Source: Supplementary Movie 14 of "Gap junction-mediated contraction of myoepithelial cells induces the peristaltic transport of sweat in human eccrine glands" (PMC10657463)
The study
The authors isolate live eccrine sweat glands from human surgical skin, stain them, and image the coiled part by 3D confocal microscopy while adding drugs that act on cholinergic receptors, actin or gap junctions.

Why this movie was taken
It belongs to a pair testing carbenoxolone (CBX), a broad gap junction inhibitor. From the figure order and the frames this is probably the gland without CBX, stimulated with the cholinergic agonist pilocarpine (10 mM); the caption does not say so. Left: original image of nuclei (Hoechst 33342, grey). Right: the same nuclei as a colour overlay, which in the paper's matching movies shows the starting time in green and the current time in magenta; white means the two overlap. In the paper, myoepithelial nuclei are elliptical and luminal nuclei are round. The clock reads min:s, about 1:00 to 28:30; frames were taken every 30 or 40 s. The related graph puts pilocarpine at 10:00, but no label marks it here. No scale bar.

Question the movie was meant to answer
Do the nuclei change position during the recording, and if so which ones, when and in what direction?

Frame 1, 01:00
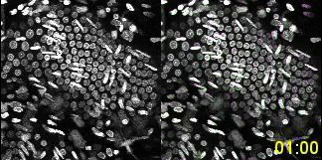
The secretory coil of a human eccrine sweat gland is a tube of luminal cells, which secrete the fluid, wrapped by spindle-shaped myoepithelial cells rich in actin and myosin. In the living gland, sympathetic nerves release acetylcholine. Muscarinic receptors then raise calcium, which drives salt and water secretion in luminal cells and contraction in myoepithelial cells. Gap junctions could pass ions and small messengers between cells and so coordinate the pull, which is what the CBX pair tests. Here pilocarpine probably replaces the nerve signal. Hoechst shows only nuclei, so contraction must be read from nuclei being carried along as their cells shorten or the tube deforms.

The gland now appears to be at rest, before the likely addition at 10:00. Round luminal nuclei form a regular, closely spaced mosaic, suggesting an intact epithelium. Bright, rod-shaped myoepithelial nuclei lie among them in this view, in small groups sharing an orientation that differs between regions, probably following the wrapping cells along a curving tube. Bright nuclei outside the mosaic may belong to neighbouring coil turns or stroma. Start and current positions overlap almost everywhere, but so near the reference time this only sets the baseline; it cannot show how stable the resting gland is.

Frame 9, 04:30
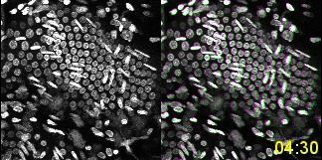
The gland is almost at rest, but one end of the segment has already begun to creep. Luminal and myoepithelial nuclei at the right-hand end have moved steadily toward the middle of the tube by about a seventh of a luminal nuclear width, while nuclei at the opposite end sit on their starting positions. The same rod-shaped myoepithelial nuclei keep their orientation, and the round luminal nuclei between them keep their neighbours, so the tube shows no local narrowing.

The offset grows toward one end and does not reverse, so a shift of the whole specimen cannot explain it. It amounts to less than one per cent of compression along the segment. Slow settling of the isolated coil after mounting would do this, and so would weak myoepithelial tone; the frames do not separate them.

This gives the baseline that was missing. Without nerve input or, probably, any agonist yet, the myoepithelial cells make no large or rhythmic spontaneous contractions. Steady tone or calcium activity without shortening would be invisible with Hoechst, so neither is ruled out.

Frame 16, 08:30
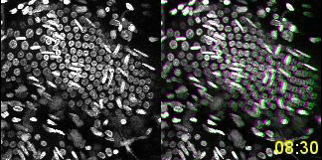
One part of the coil keeps shifting slowly while the rest stays put. Toward the right-hand end of this segment, luminal and myoepithelial nuclei have moved, gradually, toward the middle of the tube, by roughly a third of a luminal nuclear width since the start. The displacement fades along the tube, and the opposite end still overlaps its starting position.

This gradient implies slight compression of the tissue, about two per cent along the segment, or bending. The epithelium stays intact, because luminal nuclei keep their neighbours and myoepithelial nuclei keep their orientation. Some nuclei at the moving edge also dim, so they may be tilting out of the focal plane.

If pilocarpine arrives at 10:00, the agonist cannot be the cause. Slow settling of the isolated coil is probably the simplest explanation, especially as some nuclei outside the mosaic move too; weak myoepithelial tone, here or in a neighbouring turn, remains possible. The baseline is therefore quiet but not motionless, and a drug response must stand out from this creep.

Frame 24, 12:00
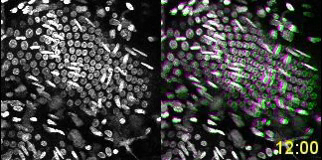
The coil keeps deforming slowly, with no abrupt contraction in the two minutes after pilocarpine was probably added at 10:00. Luminal and myoepithelial nuclei at the right-hand end move about another quarter of a luminal nuclear width toward the middle of the segment, while the opposite end stays close to its starting position. The pace across 10:00 is only a little higher than before, so most of this interval looks like a continuation of the earlier creep.

From about 11:00 to 12:00 the movement quickens slightly and turns: the moving end now also shifts a little toward the upper border of the tube, which it had hardly done before. This could be the first trace of a drug response, but the shift is under a tenth of a nuclear width.

The epithelium compresses slightly without cells changing places: luminal nuclei keep their neighbours, and myoepithelial nuclei keep their shape and orientation. More luminal nuclei dim at the moving edge, probably because the wall tilts or sinks out of focus. Some nuclei outside the tube move the same way, which suggests a pull from surrounding tissue or a neighbouring turn.

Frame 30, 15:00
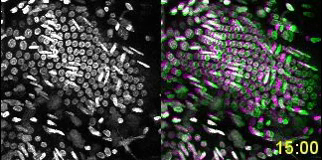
The gland segment now shortens more than twice as fast, making this the first interval that clearly stands out from the creep and plausibly contains a response to pilocarpine. Luminal and myoepithelial nuclei at the right-hand end move roughly half to two-thirds of a luminal nuclear width in three minutes. The middle moves less, and the far end starts to move for the first time, by about a sixth of a width, so compression along the segment rises from about 3.5 to 6 per cent. Movement is steady, without a twitch or visible reversal.

A separate coil turn at the lower left, still until 12:00, now shifts away from this segment by about a sixth of a width, while nuclei above it stay nearly still. Two turns changing together, in different directions, argues against drift and for a common stimulus. Muscarinic activation may be raising calcium in myoepithelial cells, so that actin and myosin shorten them along the tube; such cells do lie along the secretory tubule [PMC5479532].

Luminal cells keep their neighbours, but at the right-hand end they run ahead of the myoepithelial rods lying over them. Tissue beside the upper right border moves along and dims, so a pull from outside the segment remains possible. Hoechst cannot identify which cells generate the force.

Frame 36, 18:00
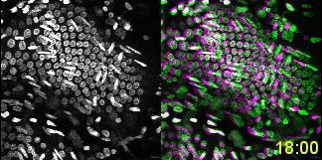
The coil segment keeps shortening without relaxing, so whatever force took over after 12:00 is sustained rather than a brief twitch. Luminal and myoepithelial nuclei at the right-hand end move about another half luminal nuclear width, at nearly the previous pace. Nuclei in the lower middle travel almost as far, whereas those at the far end move about a tenth of a width. Compression along the segment has reached about 8 to 9 per cent.

Luminal cells keep their neighbours, so the epithelium deforms as a connected sheet. It is not locked to its wrapping, however: at the right-hand end luminal nuclei have now gained roughly a third of their width on the myoepithelial rods over them. The layers may be shearing past each other, or the tube may be rolling slightly, which would carry its inner and outer layers by different amounts.

Slow, one-way motion fits tonic myoepithelial contraction, probably maintained by continued muscarinic stimulation and calcium-dependent myosin activity. The lower-left coil turn keeps moving away too, now about a third of a width from its start, so the response is not confined to one segment. Nuclei just outside the right-hand end travel with the tube, so a pull from adjoining tissue may contribute. Coordination through gap junctions is possible but not tested by this recording alone.

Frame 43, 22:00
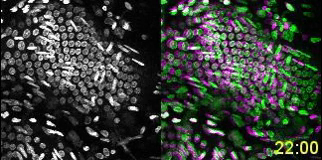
The coil segment keeps shortening but is slowing, with no sign of relaxation. Luminal nuclei at the right-hand end move by only about a third of a luminal nuclear width in four minutes, against about half in the previous three, and compression along the segment rises only to about 10 per cent. Force and resistance are probably nearing balance: tonic myoepithelial contraction may be holding the tissue while compressed neighbours and matrix push back. Fading muscarinic drive is less likely to be the whole story, since the wall does not spring back.

The far end keeps creeping the same way, by about an eighth of a width, and there the myoepithelial rods and the luminal nuclei beside them move alike. The mismatch between the layers stays at the right-hand end, where it grows little, because both layers are slowing. Rods along the upper border there lag most, perhaps because they are anchored to the tissue outside.

The lower-left coil turn has stopped moving away and holds its displaced position. Luminal cells still keep their neighbours. Some nuclei outside the moving end continue to travel with it, so a pull from an adjoining turn remains possible.

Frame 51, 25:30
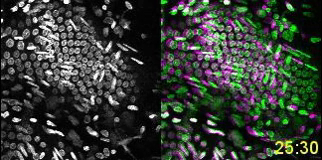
The coil segment has almost stopped shortening and is holding its new shape, which supports the idea that force and resistance are nearing balance. Luminal nuclei near the right-hand end advance by only about a seventh of their width toward the middle in three and a half minutes, the rods there by less, and about as much again toward the upper border of the tube. The middle and far end barely move. The pull is probably maintained here: continued muscarinic drive and slowly cycling or latched myosin could sustain tone. Passive retention by compressed, viscous tissue would look the same, because Hoechst shows position rather than tension.

The lower-left coil turn behaves differently. It begins to move back, recovering roughly a third of its displacement, so its tone may be fading or the tissue pulling on it may be easing.

Luminal nuclei along the right-hand and lower edges of the segment clearly dim while their neighbours keep their places, probably because the wall there tilts or sinks out of the focal plane. Some out-of-plane movement therefore continues and may slightly hide residual contraction. The luminal nuclei still lead the myoepithelial rods there, by a little more than before.

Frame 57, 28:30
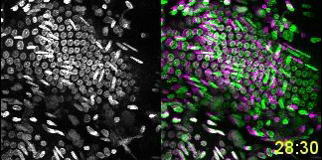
The coil segment has reached a plateau: it holds its compressed state without relaxing. Myoepithelial rods and luminal nuclei at the right-hand end shift by less than a tenth of a luminal nuclear width toward the middle, the compression along the segment no longer rises, and the dimming at the edge shows no clear progress, so the out-of-plane movement has largely settled too. The lower-left coil turn, in contrast, returns almost to its starting position. That turn has made a slow, reversible movement lasting about 16 minutes, while this segment has not recovered.

Over the whole recording, luminal nuclei at the right-hand end have moved about two of their widths, the myoepithelial rods there about one and a half, and the far end about half a width. Luminal cells kept their neighbours. Movement was fastest from about 12:00 to 18:00, which fits a slow, tonic myoepithelial response to pilocarpine; the lead of the luminal nuclei shows that they were not simply carried in step with the rods.

No repeated or travelling contraction appears, so these frames alone do not show peristalsis. Creep before 10:00 and a possible pull from an adjoining turn keep the cause uncertain. Only comparison with the CBX-treated gland can test whether gap junctions coordinate this pull.

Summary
In the secretory coil, contractile myoepithelial cells lie along a tube of luminal cells [PMC5479532]. Acetylcholine, here probably replaced by pilocarpine, can activate muscarinic receptors and raise calcium, driving luminal secretion and probably myoepithelial shortening. Hoechst shows only where nuclei are carried.

One end of the segment crept toward the middle from the first minutes, before the presumed drug addition at 10:00, and quickened only slightly by 12:00. Between 12:00 and 18:00 it moved more than twice as fast, without a twitch. It slowed by 22:00 and reached a plateau by 28:30, with no relaxation. Compression along the segment was about 3.5 per cent at 12:00 and about 11 per cent at the end, roughly along the direction most myoepithelial rods point. Luminal cells kept their neighbours but ran ahead of the rods over them at the moving end. A separate coil turn at the lower left shifted by a third of a nuclear width after 12:00 and had returned by 28:30. This fits tonic myoepithelial contraction, but settling or a pull from an adjoining turn may contribute.

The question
Yes, nuclei change position. Both elliptical myoepithelial and round luminal nuclei move in the same direction, mainly from the right-hand end toward the middle and slightly upward; displacement falls toward the opposite end. At the moving end luminal nuclei travel about two of their widths and rods about one and a half; the far end moves about half a width. Offsets are slight at 08:30, clear at 15:00, large at 22:00 and little greater at 28:30.

The movie answers which, when and where clearly, but the cause only partly. Acceleration after 12:00, in two coil turns at once, fits a delayed pilocarpine response, yet creep began earlier and the addition is unmarked. The frames show no travelling contraction. In the paired Supplementary Movie 15, presumably with CBX, luminal nuclei shift by only about an eighth of a width, with no comparable creep before 10:00. This is consistent with a gap junction role but is one pair of recordings, and CBX is not specific.

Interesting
1. Luminal nuclei slide past the myoepithelial rods at the moving end, by up to about half a nuclear width, but hardly at the far end. The mismatch is measured; whether it is shear between layers or rolling of the tube is unsure. Test: track both layers in 3D with actin and basement membrane labelled.

2. The main segment holds its deformed state while the lower-left turn moves away after 12:00 and returns between about 22:00 and 28:30. Tone may persist in one turn and fade in another, or compressed, viscous tissue may trap the first. The contrast is clear, the mechanism a guess. Test: add atropine or a myosin inhibitor at the plateau, or cut the wall by laser; rapid recoil would show stored tension.

3. Movie 15 appears to show the same gland: groups of rods recur in the same arrangement. If so, each gland is its own control, but the order matters, since a second pilocarpine dose could work less well. The match is likely, the order unknown. Test: repeat with the order reversed, and with two doses without CBX.

